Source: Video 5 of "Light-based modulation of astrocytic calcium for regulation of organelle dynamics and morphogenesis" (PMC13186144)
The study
The authors use mercury lamp light to manipulate calcium in cultured primary astrocytes, and study organelle transport and process growth under these conditions.

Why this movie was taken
It is part of the tests of where any lamp-related calcium signal comes from. IP3 receptors (IP3Rs) are calcium channels of the endoplasmic reticulum. Primary astrocytes came from mice with floxed genes for all three IP3Rs. Top row, Control: no TAT-Cre. Bottom row, IP3R TKO (triple knockout): treated with TAT-Cre and used 7 days later. Green is the calcium sensor GCaMP6f, brighter when calcium rises. Columns: Resting (no lamp); Local and Global, the names of two blue-light protocols (elsewhere in the paper, 4 s at 7.3–9 mW and 10 s at 44–46 mW). Each row appears to show one cell three times. Frames were taken every 0.5 s; the printed clock runs 0 to 132 s. When the lamp was on relative to this clock is not stated. Scale bars 10 µm.

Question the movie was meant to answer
Does calcium in the astrocytes change under each lamp protocol, where and when, and does this differ between control and IP3R TKO cells?

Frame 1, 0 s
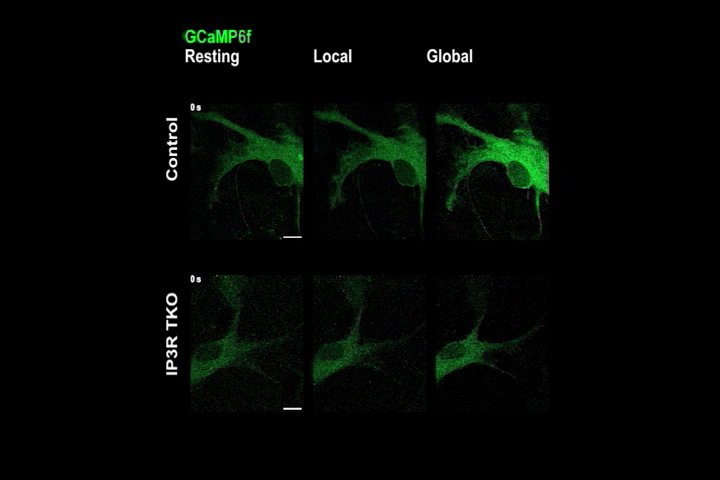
Each row follows one cultured astrocyte whose cytosol carries GCaMP6f, so its soma and processes report free calcium; the nucleus stays dim, as expected for a sensor largely kept out of it. Astrocytes normally hold cytosolic calcium near 100 nM by pumping it into the endoplasmic reticulum (ER) and out across the plasma membrane. When Gq-coupled receptors drive IP3 production, IP3Rs open and release ER calcium, and calcium itself promotes further opening, so a local release can spread into a cell-wide wave. The experiment asks whether lamp light taps this store: if it does, deleting all three IP3Rs should blunt the response, whereas entry across the plasma membrane or release from mitochondria could survive.

At clock zero, both cells look quiet under Resting and Local, with even, low signal through soma and processes and no hotspot that clearly stands out as a release site. The control cell is already brighter in Global, across the soma and into its processes. Calcium may be raised there, from a response under way or left from earlier stimulation, but different display scaling could do the same. The TKO cell is dimmer throughout, which may only mean less sensor, so each cell's change from its own baseline is what will count.

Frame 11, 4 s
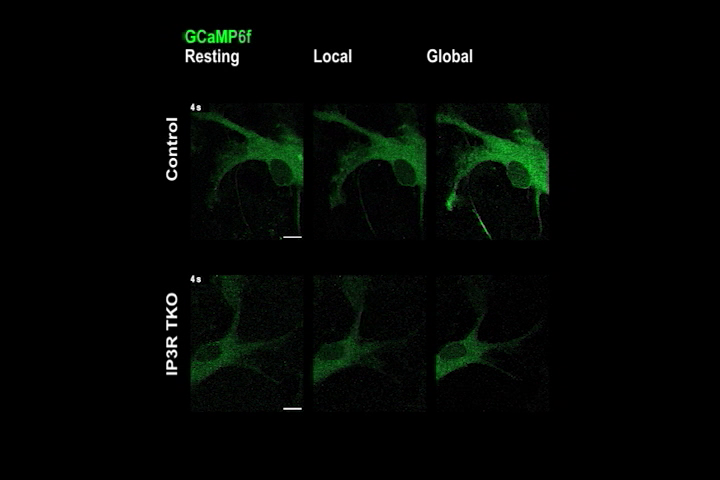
The control astrocyte in Global is clearing raised calcium from its soma while new signals start at its edges. GCaMP6f falls by about a fifth across the soma over 4 s, losing roughly half its excess, with the cell's outline unchanged, so calcium is probably being pumped into the ER and out of the cell. Smaller falls, about 5 to 10%, occur in Local and in the TKO cell under both protocols, while both Resting somas stay almost flat. Bleaching by the imaging itself would be expected at rest too, so the lamp columns probably start after some illumination. Part of that starting rise does not need IP3Rs, or reflects a light effect on the sensor.

At 4 s the tip of the curved process and a thin fibre beside it light up together in Global, without a matching rise in the soma. Thin structures hold little volume, so a small calcium flux raises their concentration sharply, whether through IP3Rs or the plasma membrane. The same fibre also flashes in Local near 3 s and is dim again by 4 s; such brevity suggests a confined event, and the fibre may belong to a neighbouring cell. The TKO cell shows no comparable hotspot, but 4 s is too short to credit the missing IP3Rs.

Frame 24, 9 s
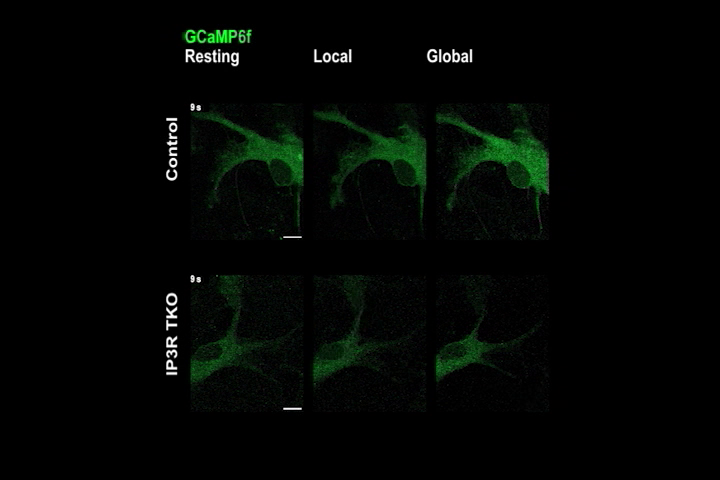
The control astrocyte in Global ends its peripheral signals within a second or two, but a weak echo runs inward. The process tip and neighbouring fibre peak at about 4 s and have largely faded by 6 s. The middle of the curved process then brightens at about 5.5 s and the soma at the process base slightly at about 6 s. That order fits weak calcium spread or a fading relay from tip to base, though separate small releases could do the same. It stops there, and the soma goes on losing its starting excess with no plateau yet.

The same fibre now flashes in Resting, at about 5 to 6 s, and is dim again by 7 s. With no lamp on, this points to spontaneous activity, so the fibre's earlier flashes in Local and Global cannot be credited to the lamp. In other work, astrocyte processes show such brief local transients at rest, partly through plasma-membrane TRPA1 entry or mitochondrial release (PMC8533159).

The Local soma and the TKO cell under both protocols also go on dimming slowly, without any transient, so there is still no genotype difference to attribute to IP3Rs.

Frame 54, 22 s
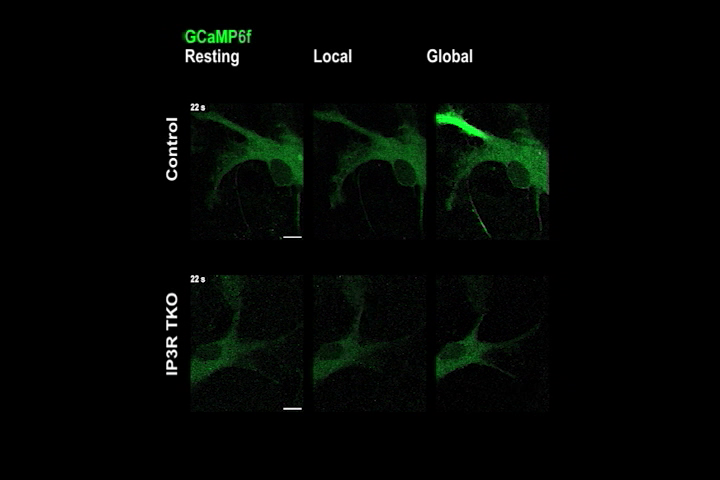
The control astrocyte in Global now fires repeated regional calcium transients, and at least one of them travels. Its straight process flares at about 11 s, to more than four times baseline, and is back near baseline by 13 s; a process beyond the soma brightens at 14 s and the soma margin near the nucleus at 17 to 18 s. The base of the curved process fires at 19 s, and within about 1 s the signal runs roughly 20 µm out to the tip. That is probably too fast for buffered diffusion, so release or entry is likely regenerated on the way. The straight process flares again at 22 s and stops near the soma, where the larger volume and uptake probably keep calcium below threshold. Quiet cytosol between the other sites still argues for several sources. The roughly 11 s between its flares would suit IP3Rs recovering from inactivation, though pulsed entry remains possible.

In Local, the control's curved base and fine protrusions flare at 14 s and fade by 16 s. In Global, the TKO soma beside its upper process rises by about 30% from 16 to 18 s, with its lower process, and fades over several seconds. So some weak, slow signal survives in the TKO cell; what it lacks so far is the strong, abrupt flares.

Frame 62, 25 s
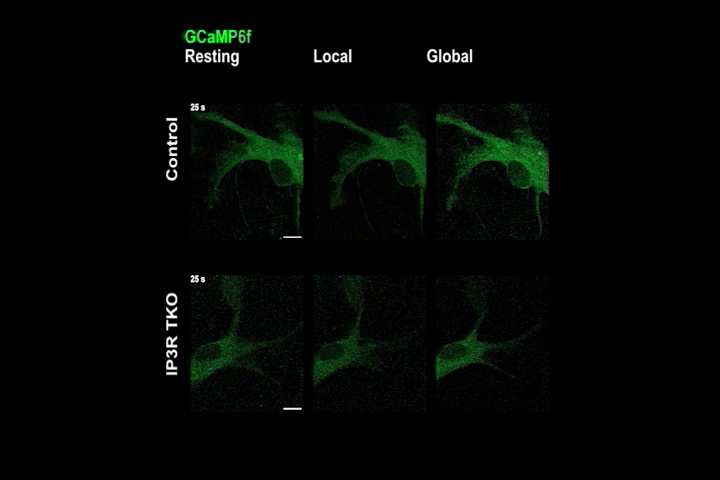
The control astrocyte in Global is clearing the calcium from its second straight-process flare while a weaker signal passes into the soma. The process stays near peak until about 23 s, then falls together along its whole length to near baseline by 25 s, so pumps and exchange seem to work evenly along it. At about 23 s the soma where the straight and curved processes meet brightens modestly, and the curved process base follows at 24 s before fading. Calcium or IP3 leaving the straight process could reach these places and release a little more, but it does not set off a full flare, so the junction probably stayed below the level needed for regeneration.

The neighbouring fibre, also lit at 22 s, goes dark by 23 s, sooner than the process. Since it also flashes at rest, its overlap with this flare may be coincidence.

In Local, fine branches beside the straight process brighten faintly at about 23.5 s and fade within about a second, leaving the process and soma quiet. Resting shows no clear transient, and the TKO cell at most a faint flicker at its branched base in Local near 24 s.

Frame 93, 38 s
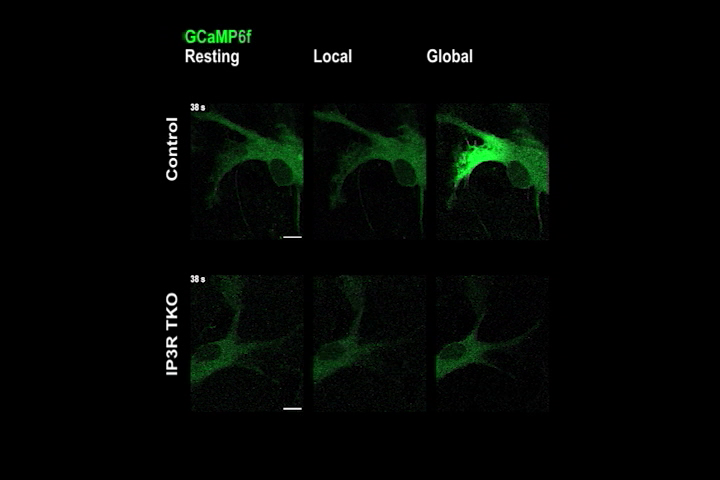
The control astrocyte in Global produces its largest transient yet, in the thick curved process. Calcium begins to rise near the base of that process at 36 s, and by 38 s GCaMP6f is very bright through most of it, its fine protrusions and the adjoining soma. The far tip stays dim, so this flare did not start there. Such growth would suit calcium recruiting neighbouring IP3Rs, though regenerative entry is not excluded. The signal fades short of the nucleus, so the response is still regional.

Other sites fire first: the curved process tip briefly at 26 s, the neighbouring fibre at 27 to 28 s with a small rise at the junctional soma, the soma margin beyond the nucleus at 29.5 s, and the thin process leaving that margin at 31 s. The last two could be one signal travelling outward, so not every site need be independent. The curved base last fired at 19 s and waited about 17 s, whereas the straight process, which fired at 11 and 22 s, now stays dim. Each region therefore seems to keep its own timing.

In Local, a small spot beside the nucleus lights for about a second at 30 s. Resting and the TKO cell show no clear transient.

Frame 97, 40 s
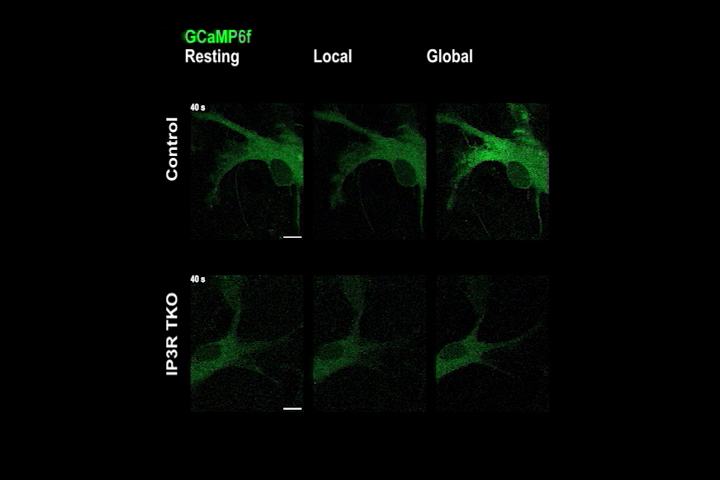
The control astrocyte in Global is clearing its large flare while a second region starts to release or admit calcium. GCaMP6f falls first along the outer part of the curved process, by about 39 s. The base and adjoining soma stay bright a little longer, then fade to a modest residue by 40 s. This order would suit pumps emptying thin, membrane-rich parts fastest, although the base may also have kept releasing calcium for longer. The soma around the nucleus looks only slightly brighter at 40 s, so some calcium probably diffuses in without setting off strong release there.

As the flare fades, the process beyond the soma lights up in patches at about 39.5 s, first far out and then closer to the soma by 40 s. The dimmer cytosol between argues against a simple continuation of the flare, though IP3 spreading ahead of calcium could link the two sites. Whether this signal will enter the soma is not yet clear.

Resting, Local and the TKO cell show no clear transient.

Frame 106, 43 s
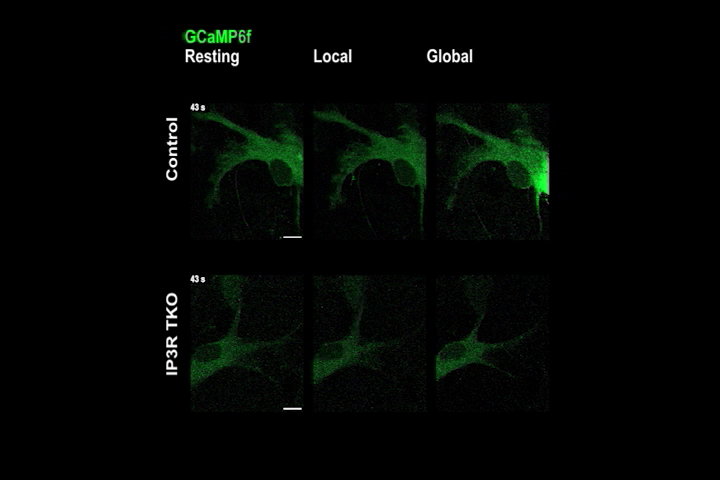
The control astrocyte in Global finishes clearing one round of signals, then abruptly raises calcium at another site. The thick process base and adjoining soma lose their residue by about 42 s. The patches in the process beyond the soma fade by about 41 s without a wave entering the soma, which settles the earlier question. The neighbouring fibre flashes again at about 41 s and is fading by 42 s.

At 43 s the soma margin beyond the nucleus goes from near baseline to very bright within about half a second, along with the start of its thin process. This part of the margin fired at 29.5 s, and a neighbouring part, about 18 µm away, at 17 s, so it is probably a recurring site, now recruiting far more channels. Cooperative IP3R opening could rise this fast, but so could a burst of entry, or a wave arriving from the part of the cell outside the field. Cytosol on the other side of the nucleus is still quiet.

Local shows only a tiny spot beside the curved process, too brief to interpret; Resting and the TKO cell stay quiet.

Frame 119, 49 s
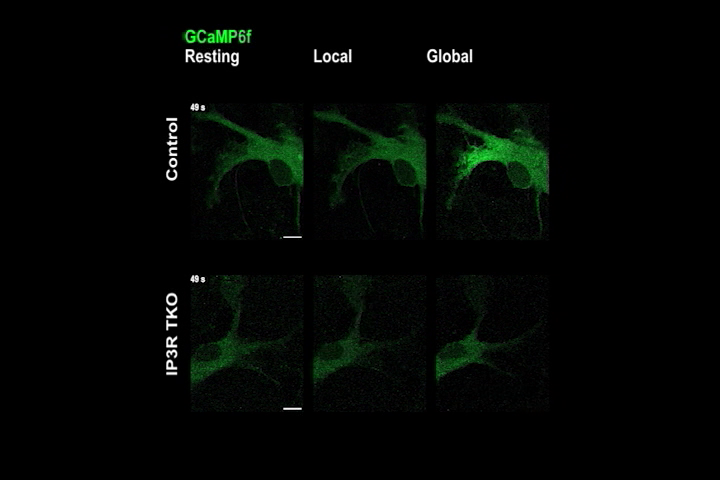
The control astrocyte in Global clears its large flare at the soma margin, then starts another in the thick curved process. Calcium at the margin and in its thin process peaks near 44 s. It then falls over about 3 s, while cytosol around the nucleus brightens modestly in a gradient away from the margin. This looks like calcium spreading into the soma, mostly by diffusion, without full regenerative release. A patch in the process beyond the soma and the neighbouring fibre flash at about 45 s.

At 48 s the base of the curved process brightens, and by 49 s the signal has extended outward into its fine protrusions, leaving the far tip dimmer, much like the 36 to 38 s flare. Calcium or IP3 arriving from the margin could have primed this site, but the roughly 12 s since that flare began also fits the site's own recovery.

Resting, Local and the TKO cell show no clear transient.

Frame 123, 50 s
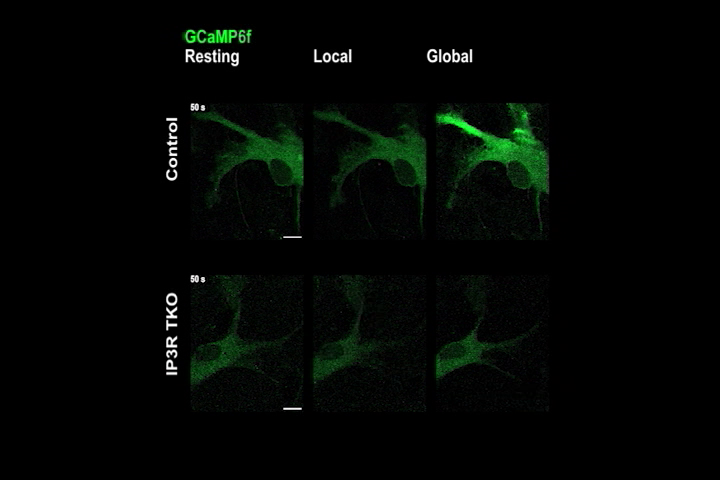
The control astrocyte in Global clears its curved-process flare while calcium rises in two other processes almost together. GCaMP6f again fades outside-first along the curved process, leaving residue in the adjoining soma. Within about half a second, near 50 s, the outer end of the long straight process and the process beyond the soma both brighten. In the straight process the bright zone then advances roughly 10 µm toward the soma in the next half second. That is probably too fast for buffered calcium diffusing alone, so release or entry is likely being regenerated along the way, as in IP3R-driven waves; a single step gives only a rough speed.

Onset so near the edge of the field means the signal may have begun outside it. The shared timing hints at a common drive, such as raised IP3, but could be chance. Soma at the straight process's base brightens slightly, without yet showing a wave across the cell.

Resting, Local and the TKO cell stay quiet.

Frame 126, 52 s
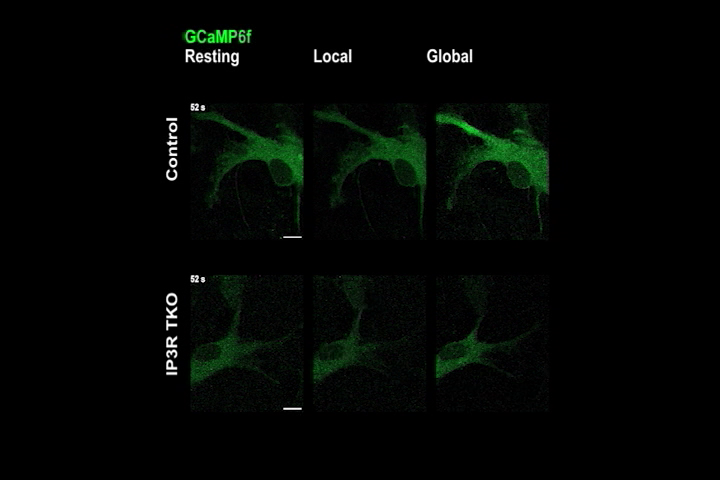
The control astrocyte in Global clears calcium from both processes, and the inward-moving signal in the straight process dies out before it crosses the soma. GCaMP6f dims first at the outer end of that process, by about 51 s, while the stretch nearer the soma stays bright until about 51.5 s and is fading by 52 s. Earlier decline where the signal arrived first fits a short, travelling episode of release or entry that shuts off behind its front, though thinner cytoplasm further out could also clear faster. Soma at the process base loses its modest excess without flaring, so calcium there probably stayed below the level needed to regenerate the signal, as in the wide, well-buffered soma before.

The process beyond the soma is nearly back to baseline by 52 s, while the straight process keeps a residue. Even if a common drive started both, each appears to end its signal locally.

Resting, Local and the TKO cell show no clear transient.

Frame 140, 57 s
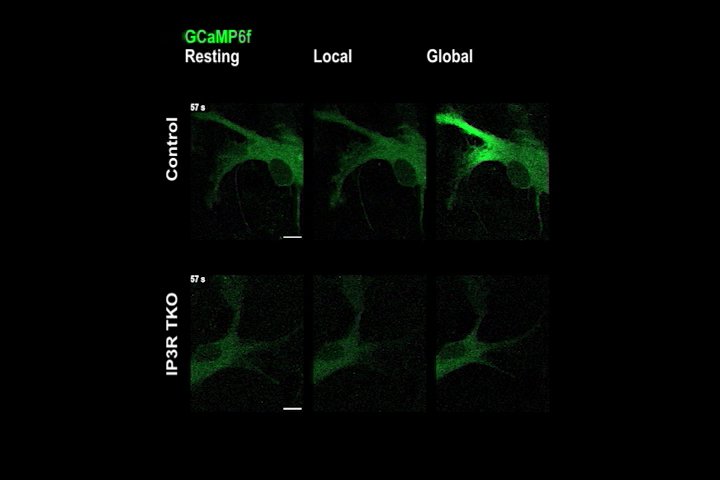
The control astrocyte in Global now carries a calcium signal from one process through adjoining soma to the base of another. After its residue fades, the straight process brightens at its outer end near 54 s, partly subsides, then lights strongly along most of its visible length by 56 to 57 s. About 1 s later the bright zone extends roughly 10 µm into the junctional soma and curved-process base. Regenerative IP3R release relayed across the junction fits this, though simultaneous entry or separate firing could contribute. The nuclear side of the soma remains quiet.

The curved base and its fine protrusions had already flared briefly at 55 to 56 s and dimmed before the junction lit. That smaller event may have primed the base, and refiring within 2 s weakens my earlier idea of an 11–12 s recovery time.

The neighbouring fibre flashes near 54 s in Global and near 57 s in Local, where fine branches also brighten faintly at 55 to 56 s. In Resting, the thin process beyond the nucleus brightens by about 40% for roughly half a second at 56 s, a small spontaneous event in the control cell itself. The TKO cell stays quiet.

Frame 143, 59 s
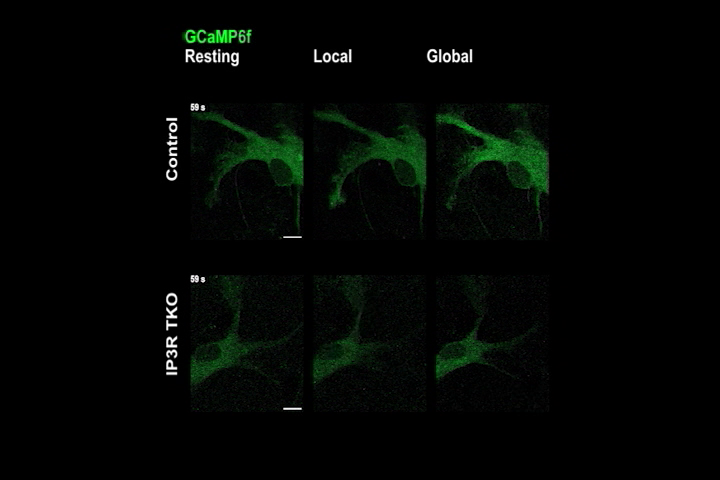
The control astrocyte in Local now raises calcium at the tip of its curved process, a part that had stayed quiet there although the base of the same process fired at 14 s. GCaMP6f begins to brighten at the tip by about 58.5 s and more strongly at 59 s, while the process base and soma stay steady. A small flux into this thin compartment could produce such a confined rise, through either IP3Rs or plasma-membrane entry. The same tip fired in Global, and it has not clearly fired in Resting, but with lamp timing unknown a spontaneous event remains possible.

In Global, the straight process fades first and the junctional soma and curved base stay bright until about 58.5 s, then fall, repeating the order of arrival. The soma near the nucleus is only modestly brighter at 59 s, so calcium probably diffuses in without a full regenerative wave. The neighbouring fibre flashes near 58 s and fades by 59 s. Resting and the TKO cell stay quiet.

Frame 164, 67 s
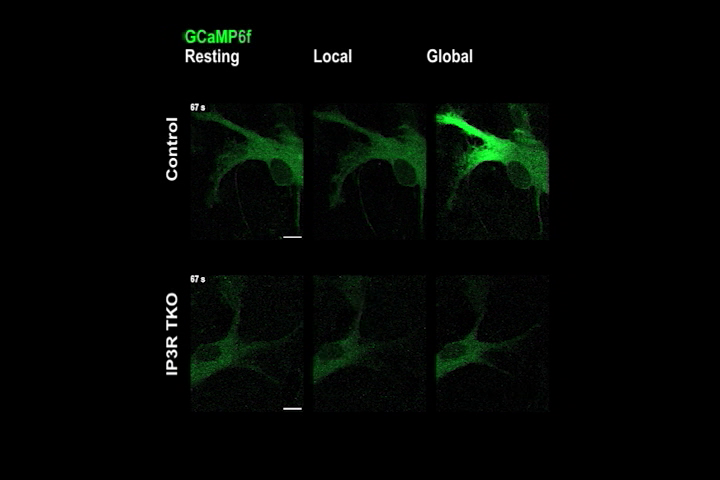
The control astrocyte in Global quiets for several seconds, then produces its widest calcium rise so far. The earlier residue is gone by 60 s. The soma margin beyond the nucleus brightens modestly at 63 to 64 s. The middle of the curved process and its fine protrusions then light up at 66 s, and by 67 s this signal has grown through the curved base into the junctional soma while the inner straight process is still dark. At the same moment the outer end of the straight process starts to brighten. Half a second later the whole straight process is very bright and the process beyond the soma is rising too. Two sites therefore seem to fire almost together and join at the junction, about 10 s after it last flared. A shared drive such as raised IP3 would fit, with regenerative IP3R release filling the stretch between; entry remains possible. Perinuclear soma is only slightly raised so far.

In Local, the process-tip signal is gone by 61 s, returns for an instant at 64 s, and never recruits the soma; the neighbouring fibre flashes at 66 s. The TKO cell in Local brightens by about 70% in the soma between its processes at 63 s and is nearly back by 65 s. Without IP3Rs, entry or mitochondria would have to supply this, unless deletion is incomplete. Resting stays quiet.

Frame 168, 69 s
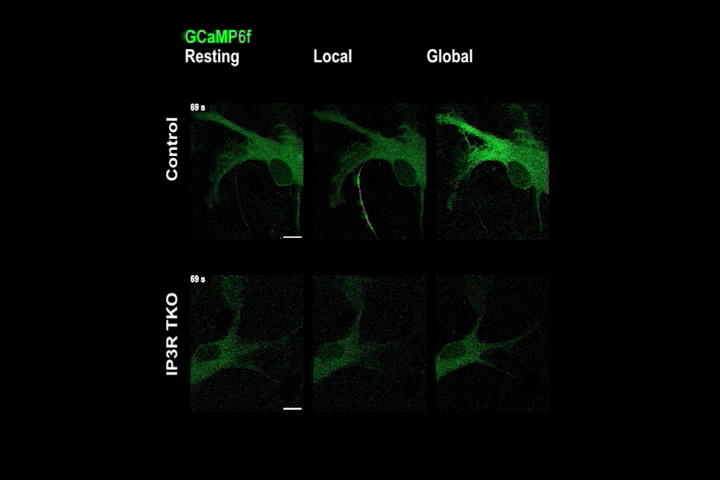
The control astrocyte in Global takes its large response to a peak, then clears about half of it by 69 s. At about 68 s high calcium fills the straight process, junction and curved base and, for the first time since the start, enters the perinuclear soma, which doubles its signal over the near half of the nucleus. Beyond that the rise falls off along the soma and the far margin does not respond, so calcium probably drops below the level needed to regenerate it partway across. The outer straight process dims first, while the inner process, junction and perinuclear soma still hold roughly 40 to 50% of their peak at 69 s. This order fits release that closes behind its front, with pumps then dominating. The process beyond the soma rises and falls in step, which suits a common drive.

In Local, the neighbouring fibre gives its strongest flash yet: its far part lights first, and within about half a second signal has spread some 15–20 µm along it toward the astrocyte. That is probably too fast for diffusion alone, but the curved process and soma do not respond, which keeps the fibre's signal separate. Resting and the TKO cell stay quiet.

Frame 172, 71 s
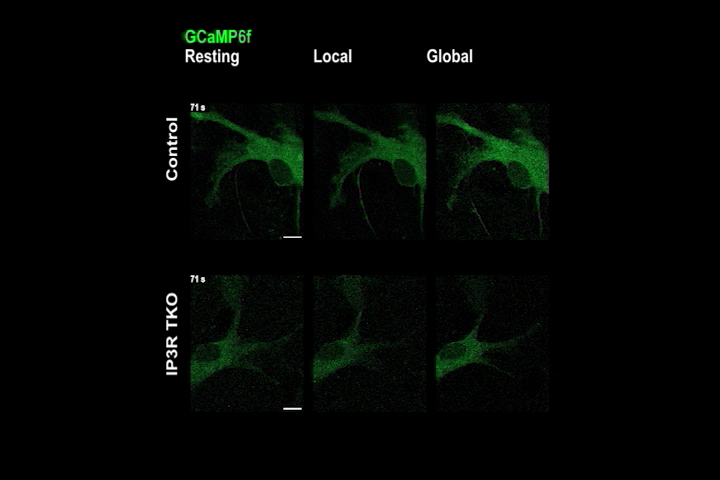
The control astrocyte in Global finishes returning junctional calcium toward baseline. The excess at the junction is much reduced by about 70 s and nearly level with the surrounding soma by 71 s. No new wave enters the perinuclear soma, so pumps and dilution appear to outpace any further release.

In Local, the neighbouring fibre clears its strong flash over about 2 s, longer than most of its earlier flashes. Its far part fades first and the part nearest the astrocyte last, the order in which they lit. Signal lingers in beads along the fibre, perhaps swellings that hold more sensor and empty more slowly. In Global the same fibre brightens weakly at 71 s.

In Resting, the outer end of the straight process brightens at 71 s, a clearer start than the brief thin-process event at 56 s. If it persists, this process can also signal spontaneously, and Global would be raising its activity rather than creating it. The TKO cell stays quiet.

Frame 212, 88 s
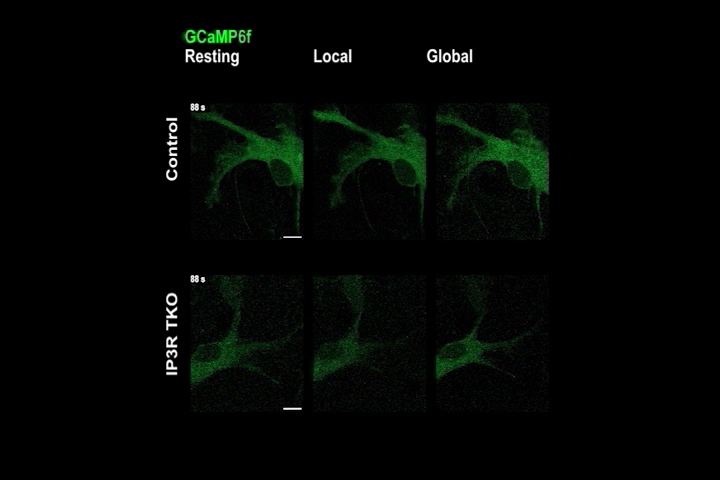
The control astrocyte shows that strong flares need no lamp. In Resting, its straight process rises at 71 to 72 s together with a brief signal at the curved base, then flares at 75 s to about five times baseline, as bright as this process becomes in Global, and is back near baseline by 78 s. The same process rises three times in Local, at 79, 83 and 86 to 88 s, so those rises need not be lamp-driven.

The IP3R TKO astrocyte gives its strongest calcium signal, also in Resting. From 75 s, GCaMP6f brightens at the branched base and spreads along the lower process to about three times baseline at 76 s, while the soma stays low; it is gone by 78 s. If recombination was complete, this calcium came through another route, such as plasma-membrane entry or mitochondrial release; residual IP3Rs cannot be excluded. It also shows that the sensor can report a strong rise in this cell.

In Global, the straight process's outer end is bright at 73.5 s. The curved base and adjoining soma flare at 82 s, with clearance by 84 s and no perinuclear wave. The neighbouring fibre fires at 81 s and again at 83.5 s, once the flare has faded, supporting separate control.

